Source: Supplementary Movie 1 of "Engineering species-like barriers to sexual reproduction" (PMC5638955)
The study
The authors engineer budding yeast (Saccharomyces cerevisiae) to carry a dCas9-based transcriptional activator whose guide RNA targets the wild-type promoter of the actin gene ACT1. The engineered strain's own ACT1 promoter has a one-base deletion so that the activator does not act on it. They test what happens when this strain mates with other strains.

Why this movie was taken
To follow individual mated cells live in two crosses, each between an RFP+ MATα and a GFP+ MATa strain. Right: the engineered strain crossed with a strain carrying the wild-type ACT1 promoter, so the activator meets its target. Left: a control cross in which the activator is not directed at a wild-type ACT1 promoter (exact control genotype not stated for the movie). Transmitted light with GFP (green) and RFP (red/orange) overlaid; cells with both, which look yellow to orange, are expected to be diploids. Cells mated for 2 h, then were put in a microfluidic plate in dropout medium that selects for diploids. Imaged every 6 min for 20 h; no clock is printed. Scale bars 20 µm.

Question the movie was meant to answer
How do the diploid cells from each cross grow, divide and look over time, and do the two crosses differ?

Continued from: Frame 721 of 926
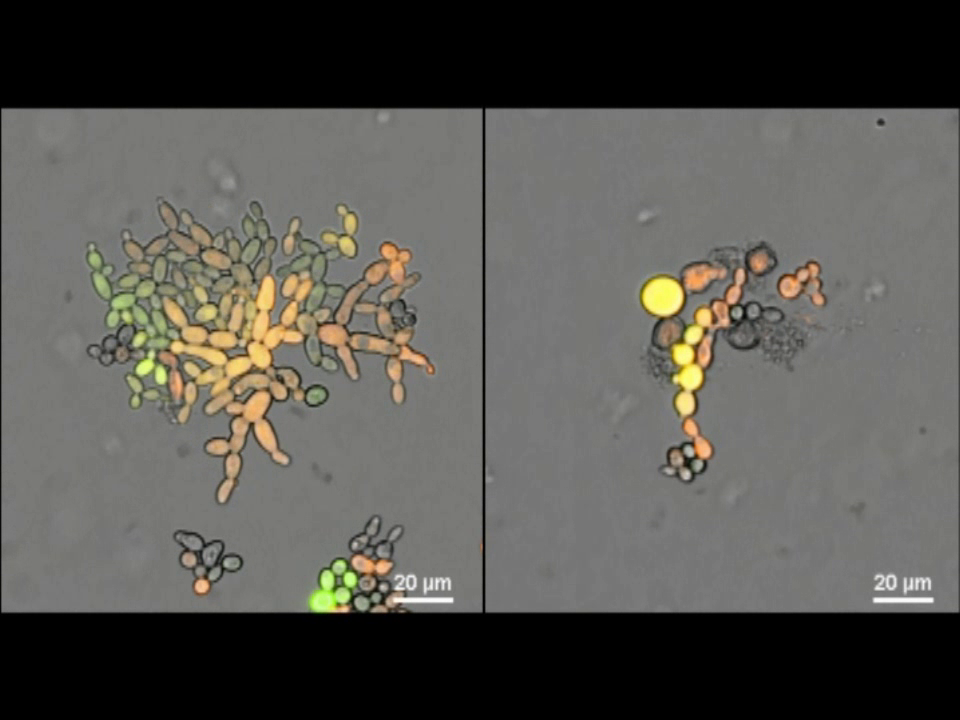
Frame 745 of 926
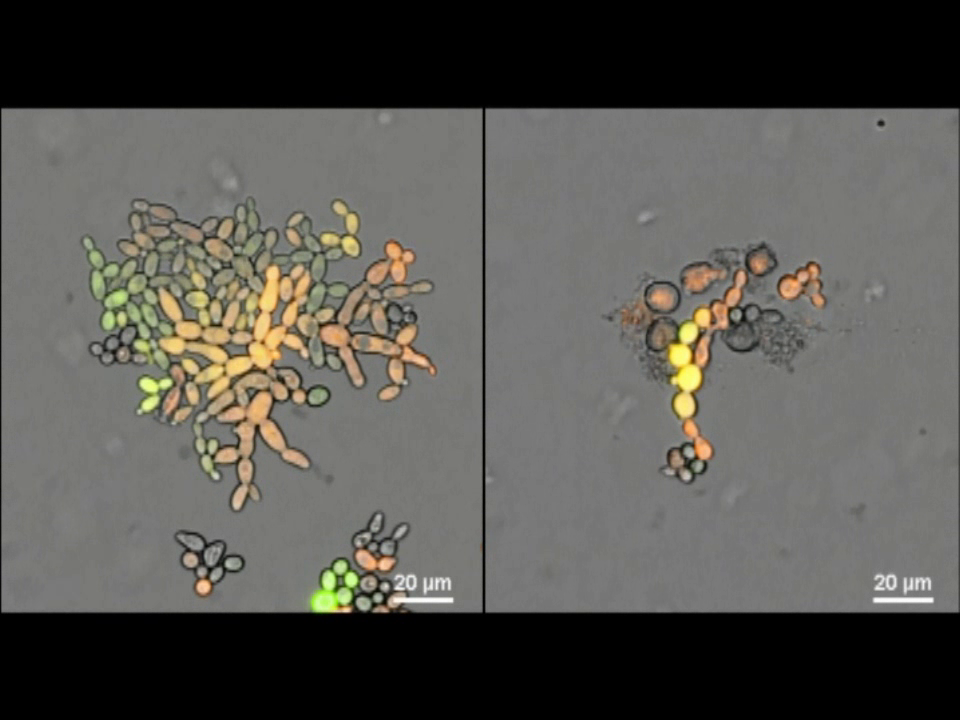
The last of the big experimental spheres has now burst, so every sphere of roughly 12–14 µm that I followed has ended in lysis. It holds steady at about 14 µm with no bud, then at around 16 hours, within about one imaging interval, it recoils to roughly 12 µm and spills granular contents. GFP is lost at once, while RFP stays in the debris and in a central patch of the remnant. Stable size right up to rupture suggests that the wall failed locally under turgor, probably where remodelling was poor, though the wall is not imaged.

The neighbouring chain keeps both reporters, so its cytoplasm was separate from the sphere's. These smaller hybrids are intact but add no clear daughter.

The control diploids keep budding: the lower chain's end cell gains a side bud, and the outer arm sends out another oval daughter. A small weak-GFP group beside that chain arrived abruptly, so it was probably displaced from the colony edge rather than newly grown there.

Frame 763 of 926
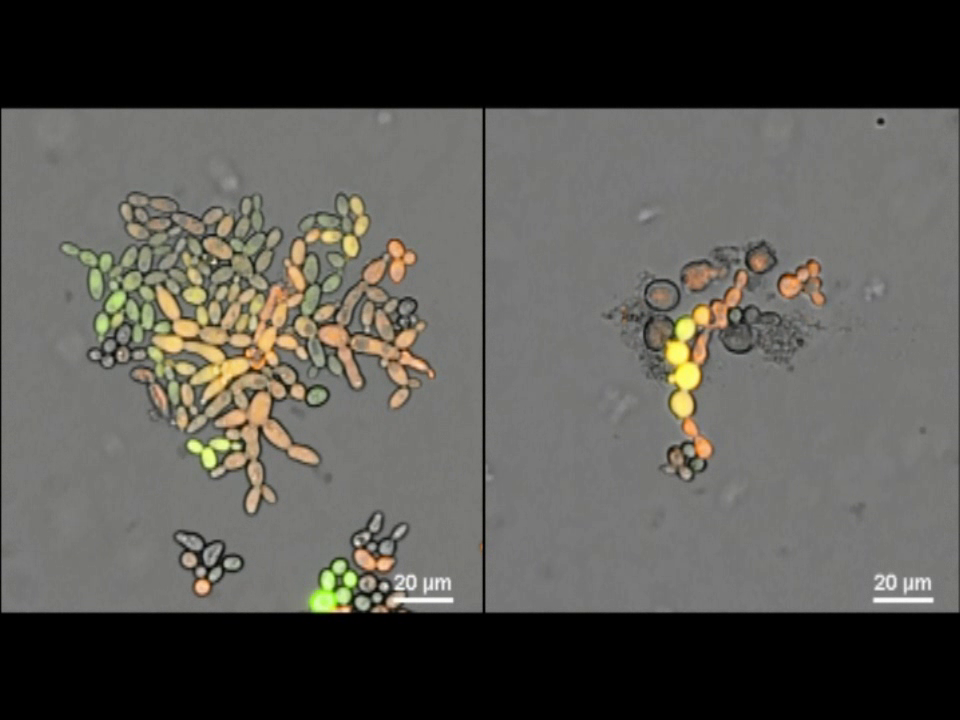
The control family loses more of its older cells while the rest of it continues to grow. At about 16.2 hours, within one or two imaging intervals, the long, bright cells running outward from the family's centre collapse into narrow, RFP-rich remnants. A small central cell loses GFP in the same step and keeps RFP mainly at its rim. Their joint failure suggests that they shared cytoplasm or were damaged together, and the cause is unknown. Adjoining bright cells keep both reporters, so they were probably already sealed off by septa. Control lysis is therefore recurrent, but surrounding diploids survive, pivot into the space and enlarge their small buds.

The weak-GFP group beside the lower chain is swept away, supporting my view that it had drifted there. The bright-GFP trio is then also displaced to that chain, so its arrival is not growth.

In the experimental cross, the latest burst sphere and its debris lose RFP. The remaining hybrid chain stays intact and swells slightly without a clear new daughter, so it is still synthesizing but hardly dividing.

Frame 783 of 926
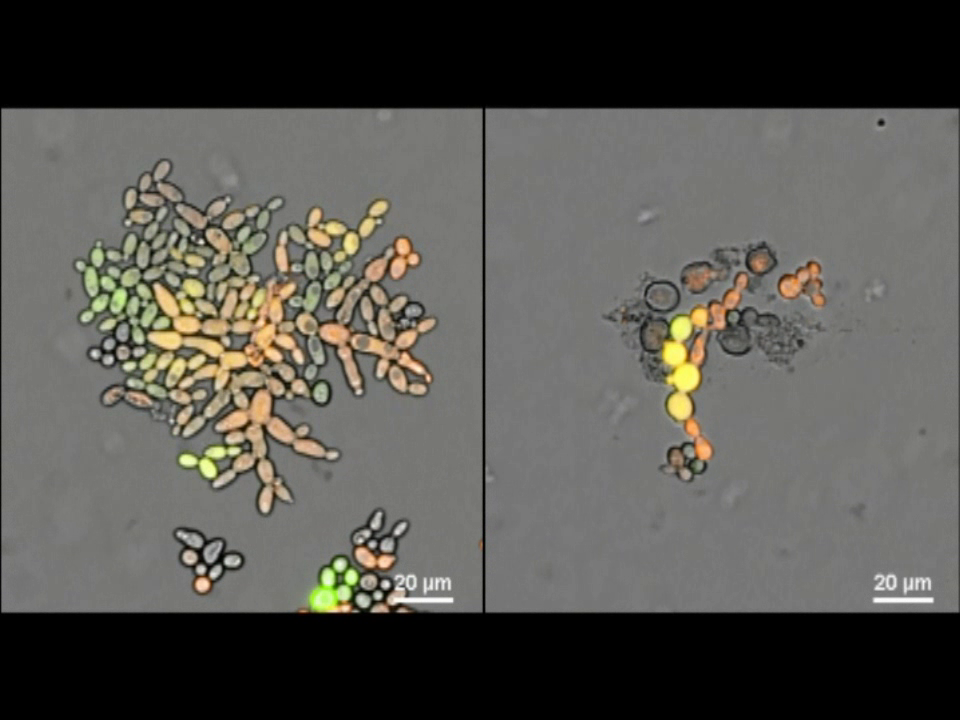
The control diploids are turning new buds into daughters while the surviving hybrids only swell, so the difference in productivity persists at nearly 17 hours. Over about 25 minutes, control cells at the tips of the lower arms enlarge buds that were tiny or not visible before, and one long cell gains both a tip bud and a side bud. Targeted secretion is therefore active at many sites at once. The upper chains also pivot outward, probably pushed by growth in the crowded interior. An RFP-rich dead pair at the colony edge swings out without regaining volume, so its movement is passive. The earlier central remnants stay collapsed, but living neighbours press around them and keep budding.

In the experimental cross, the remaining cells with both reporters stay intact at up to about 10 µm. They round out slightly without a clear new daughter, and none bursts. They are below the size at which the larger spheres lysed, which fits accumulating wall stress but does not prove it.

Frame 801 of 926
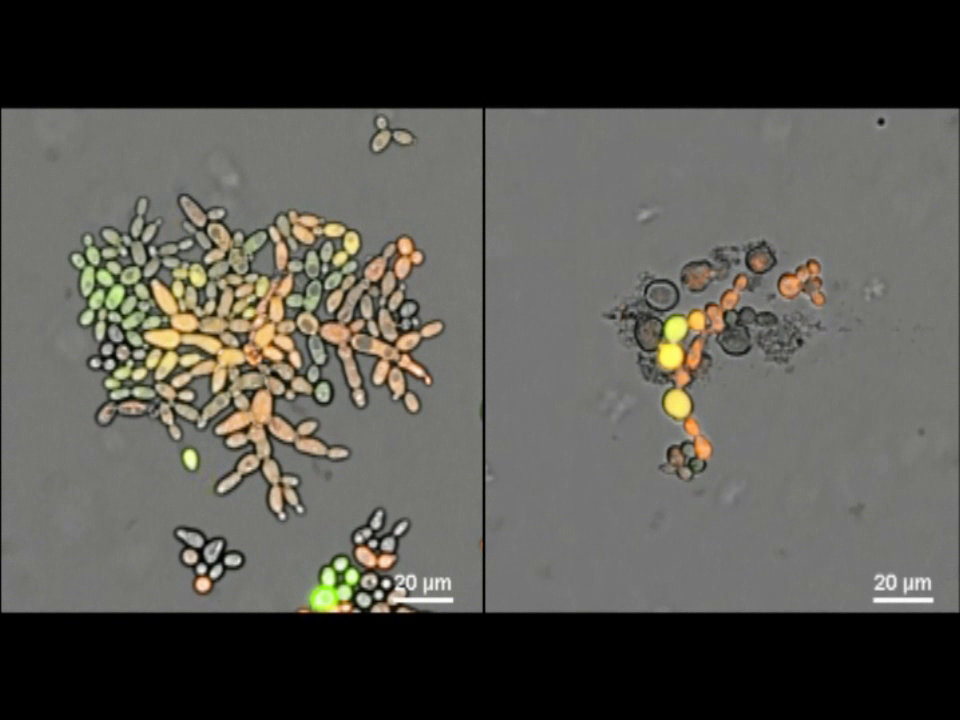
Another hybrid ruptures, showing that lysis does not require the cell to reach 12–14 µm first. Shortly after 17 hours, within about one imaging interval, the roughly 10 µm cell in the middle of the surviving chain loses its GFP and its rounded body, leaving debris and RFP-rich material beside the RFP-only cells. I had linked survival to smaller size; wall quality probably matters more, though the wall is not imaged. Both neighbouring hybrids keep their GFP, so their cytoplasm was evidently separate. The remaining three stay intact and swell slightly without a clear new daughter, so synthesis continues with little division.

The control diploids keep small buds forming at the tips of the lower arm. Cells at the upper edge pivot and detach, probably in the medium flow, while a three-cell group arrives abruptly nearby. All but one of the bright-GFP cells are swept away, confirming that they were displaced visitors. Cell number here therefore underestimates division, because living daughters also leave.

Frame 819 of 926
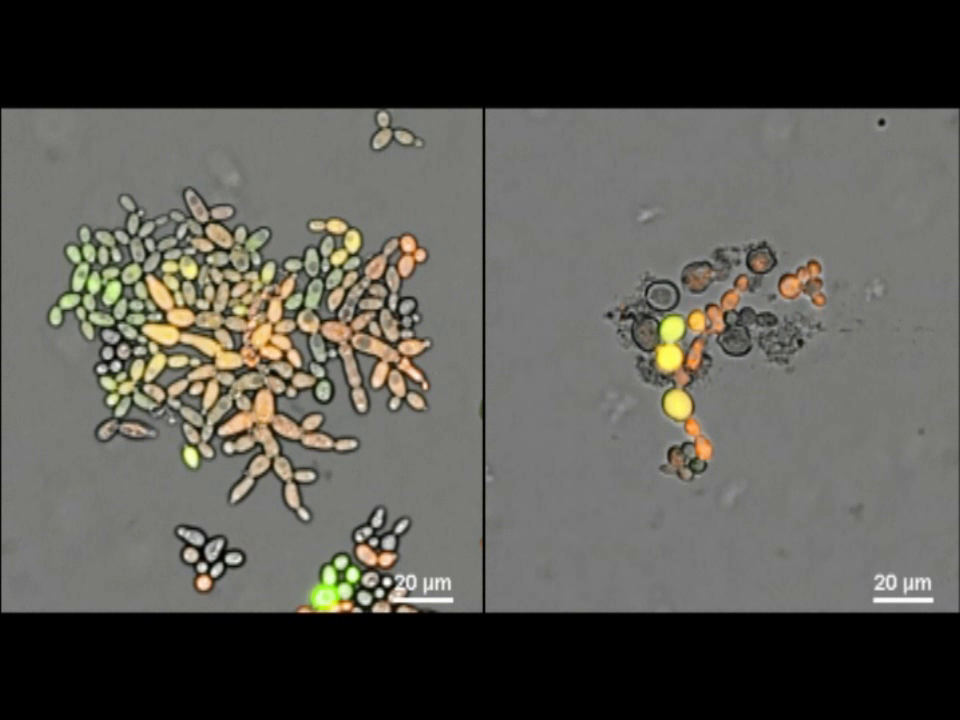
The control diploids continue to bud while the surviving hybrids only swell, so the gap in productivity keeps widening at about 17.7 hours. At the tips of the control's lowest arm, a small side bud fills into an oval daughter and the end cell lengthens within roughly 25 minutes, so targeted secretion is still active there. GFP-dominant cells at the colony's margin fan outward, probably pushed by growth behind them.

An RFP-rich branch at the upper edge disappears within about one imaging interval, leaving its brighter neighbours attached. Such a sudden loss without debris means it probably broke off and was carried away by flow, rather than lysing. The dead RFP-rich pair swings further out, still collapsed.

In the experimental cross, the three hybrids stay intact, retain both reporters and show no clear new bud. Each widens by about 5%, to roughly 9.5–10 µm on average, while a small stalled hybrid beside the dead zygote keeps its size. Synthesis and turgor therefore still expand these three without visible division. RFP in the last burst cell's remnant fades, as in earlier lysed cells.

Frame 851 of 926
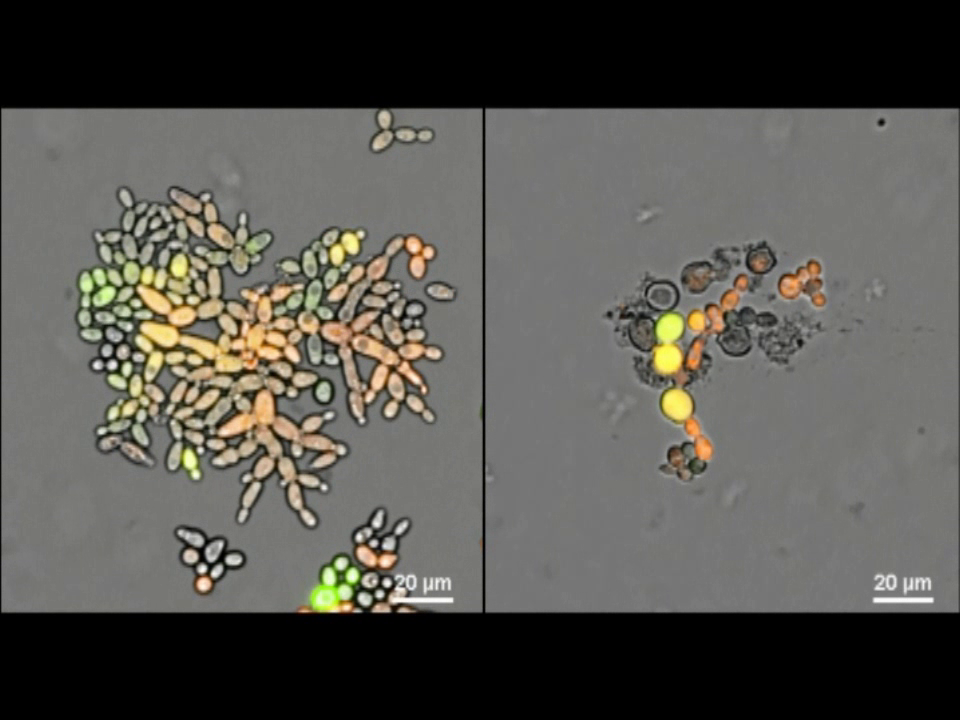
The control diploids keep converting secretion into buds while the three surviving hybrids only swell, so the difference between crosses persists at about 18.4 hours. In the control, the lower arm's end cells carry new small buds, and the detached three-cell group enlarges its tip bud into a distinct daughter. The remaining bright-GFP cell at the lower edge also makes a bud within about 40 minutes. Growth in the selective medium suggests that this displaced cell is a diploid with uneven reporter levels rather than a haploid, though stored nutrients could support one bud.

The outer cells of the upper bright chain disappear without debris, leaving a pair. Late in the interval the GFP-rich margin shifts inward and loses outer cells, so flow is probably still removing living daughters.

The hybrids keep both reporters and widen further, the lowest to about 11 µm and the upper becoming a little oval, without a clear new bud or rupture. Synthesis and turgor are still expanding these cells, while the growth is not focused into a daughter.

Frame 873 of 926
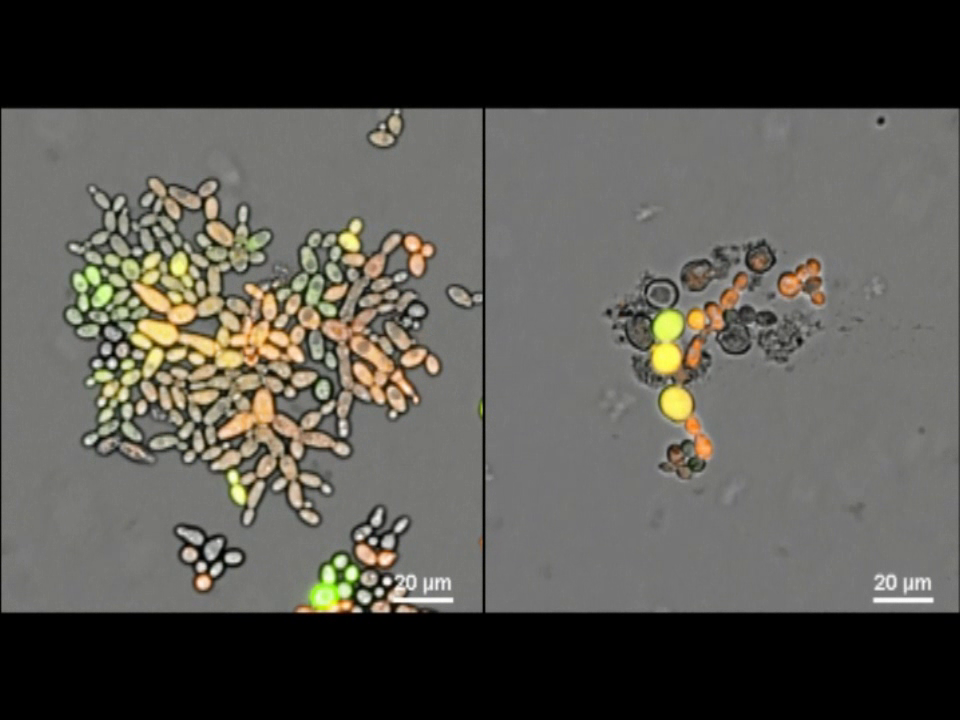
The control diploids keep budding at nearly 19 hours, while the three surviving hybrids remain stuck in slow expansion. At the control's upper margin, the cell with strong GFP and RFP fills out its bud, so secretion there is still targeted. The bright GFP cell at the lower edge also enlarges its bud as it is flipped onto the lower arm, which slightly strengthens the case that it is a diploid.

The colony keeps losing cells. The detached group sheds two cells early on, and later the bright upper cell's partner vanishes with its bud without leaving a collapsed body, so both were probably carried off by flow. Near the family's centre, a pale budded cell leaves and exposes granules that already lay beside the collapsed remnants there. A small RFP-rich cell next to them then disappears within one interval. Because the granules came first, that cell was probably displaced rather than lysed. RFP-rich branches also fold inward, a passive rearrangement.

The hybrids keep both reporters and show no clear bud or rupture. Each widens by about 5% or more in this half hour, the lowest to roughly 11–12 µm, and their walls still hold.

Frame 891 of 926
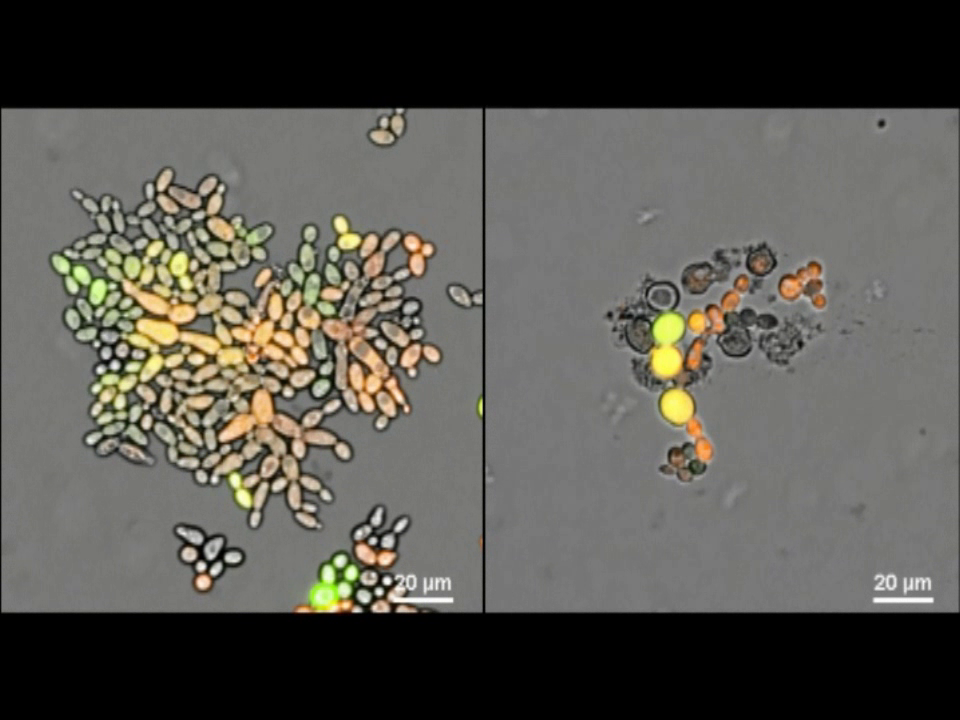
The control diploids keep adding to their buds at about 19.2 hours, while the hybrids only swell. The bright cell at the control's upper margin fills out its bud further, and the GFP-dominant cells on the opposite flank are pushed outward, probably by growth and crowding behind them.

Older control cells are still being lost. Near the family's centre, a cell darkens and narrows into an RFP-rich remnant over a few imaging intervals, and the adjoining cell swings away from it. This fits loss of turgor, but crowding hides whether the cell burst. Late in the interval, the end of a pale, elongated branch disappears without visible debris as its neighbours shift, so it probably broke off rather than lysed.

The three hybrids remain intact and bright for both reporters, with no clear bud. The lowest reaches about 12 µm, so synthesis and turgor still expand it slowly. It is now within the size range at which earlier spheres burst, but size alone does not predict when a wall will fail.

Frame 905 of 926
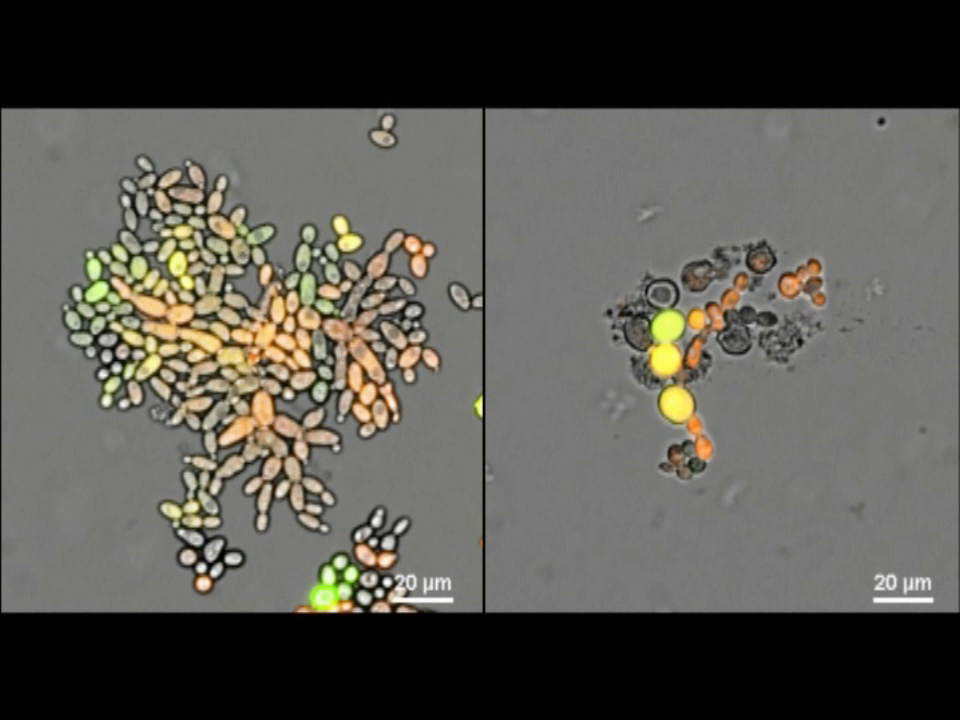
The control family loses another older cell at about 19.5 hours, while its younger diploids keep budding. Within about one imaging interval, the large, bright tapered cell left of the family's centre loses most of its GFP and narrows into an RFP-rich body. This repeats the pattern of earlier control collapses and probably reflects rupture. The adjoining tapered cell changes little, so its cytoplasm is probably sealed off. Small buds appear at the tips of the lower arm, so targeted secretion continues there.

The bright pair on the lower arm disappears without debris, along with dark cells at the lower flank, probably carried off by flow. A weak-GFP group then settles beside that arm and swings down to the static haploids. It probably came from the flank just above, so this spread is displacement rather than growth.

The three hybrids stay intact with both reporters and no clear bud. Any widening in this short interval is only about 2–3%, close to what can be resolved; the lowest remains about 12 µm across, and no wall fails.

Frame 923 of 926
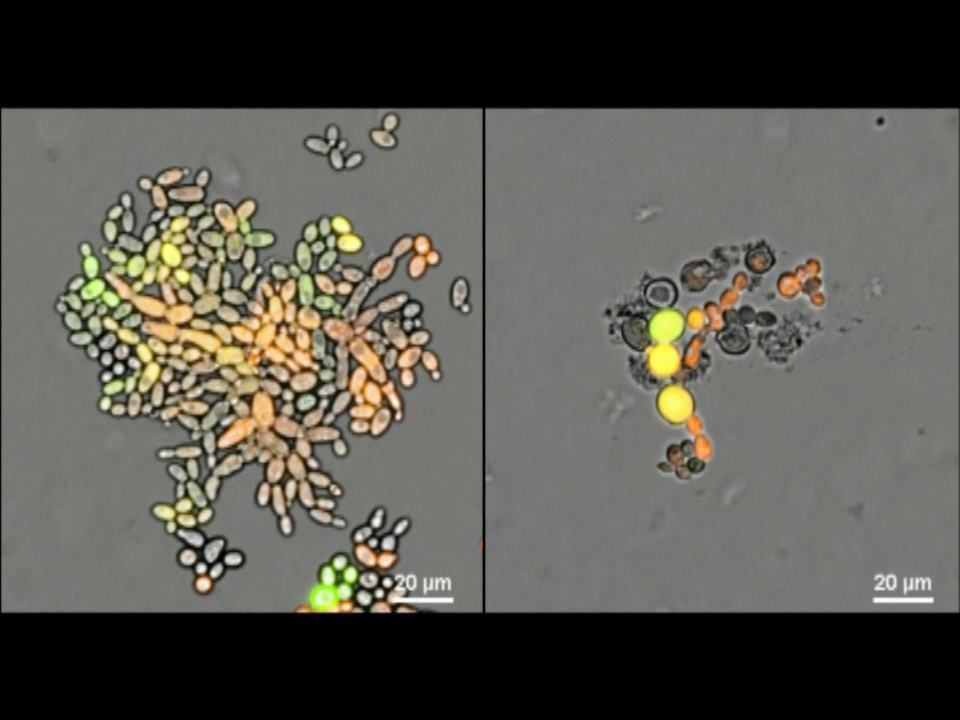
Nearly 20 hours in, the control diploids are still a budding population while the three surviving hybrids persist as swollen, barely dividing cells. The hybrids keep both reporters, so their membranes still hold. They are now about 12–13 µm across and have roughly doubled in volume or more since 17 h, with only slight widening in this interval and no rupture. The middle one carries a tiny knob that hardly grows, perhaps a stalled bud. The lysed hybrids do not recover, so this cross ends with few living hybrids and several remnants.

In the control, small buds remain at the lower arm's tips, but little new growth can be resolved in 25 minutes. Most change is displacement: upper and lower branches pivot, pale cells leave the upper margin, and a small group collects abruptly outside the colony. Near the upper centre, an RFP-rich cell vanishes within one interval beside granules that were already there, so it was probably displaced rather than lysed.

Overall, the movie supports failed division and frequent lysis when the activator meets wild-type ACT1, against sustained division despite some death in the control. Excess actin is the probable cause, but was not imaged.

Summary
After mating, cells carrying GFP and RFP bud by actin-guided secretion in both crosses, so division still worked at 2.5 h. By about 5 h some experimental diploids were rounder. From 5 to 10 h they kept synthesizing and swelling but almost stopped making daughters, probably because excess actin disrupted polarized growth. The largest sphere burst at about 10.3 h. Two more burst within one or two intervals near 13.6 h, then others at about 15.3, 16 and 17 h, each losing GFP abruptly and spilling granular contents. Turgor probably broke a weakened wall. The block was incomplete. At one end of the hybrid family, three cells emerged as buds between about 10.5 and 12.5 h. One large sphere also budded near 14.5 h, then burst together with its bud. The three swollen hybrids still intact at 20 h are those late-born cells, and they too swelled without making clear daughters. Control diploids kept budding into a large colony, although some larger cells collapsed or lysed from about 13 h and flow removed living daughters. Most presumed haploids stayed nearly static.

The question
The crosses clearly differ. Experimental diploids bud at first, then enlarge into spheres, rarely divide and often lyse. Control diploids stay mostly oval or elongated and multiply. Frame 1 shows similar small starts, frame 505 swelling and the first lysis against a budding control, and frames 721–923 accumulating remnants against a growing colony. The movie thus answers how growth, division and appearance differ clearly for these cells, but only partly for the crosses in general, because each panel follows essentially one family. It does not show why: actin, activator and wall are not imaged, and the control's genotype is not stated. Isotropic growth and fragile, lysing cells are known in yeast with disrupted F-actin (PMC2440520), which fits but does not prove the cause. Lysis itself is not unique to the experimental cross.

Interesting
1. Adjoining cells lost GFP in the same step, including the zygote with its sphere and a sphere with its bud by frame 721, while other neighbours kept theirs. The first group may share cytoplasm because cytokinesis failed, although early buds are normally open to their mothers. Moderately sure. Photobleach one cell and watch its neighbour, with septin and chitin markers; sorbitol would test whether turgor causes the bursting.

2. Control losses fell mainly on unusually large, elongated or tapered cells, some near the founding zygote and some at the ends of outer branches. These cells may carry wall damage, mating-related or otherwise, or residual activator effects. Cause unsure. Compare zygotes lacking dCas9, tracking cell age and wall staining.

3. The last hybrids to survive all came from one small, late-budding part of the family. They had not escaped the swelling, so they may simply be younger, or they may have begun with less activator. Control descendants also diverged into GFP-dominant, RFP-dominant and weakly labelled branches (frames 721–923), so uneven plasmid inheritance or expression is possible. The divergence is clear, though mixed families or displaced cells could contribute; its cause is a guess. Measure reporter copy number and ploidy in sorted cells, and image tagged dCas9 alongside actin.

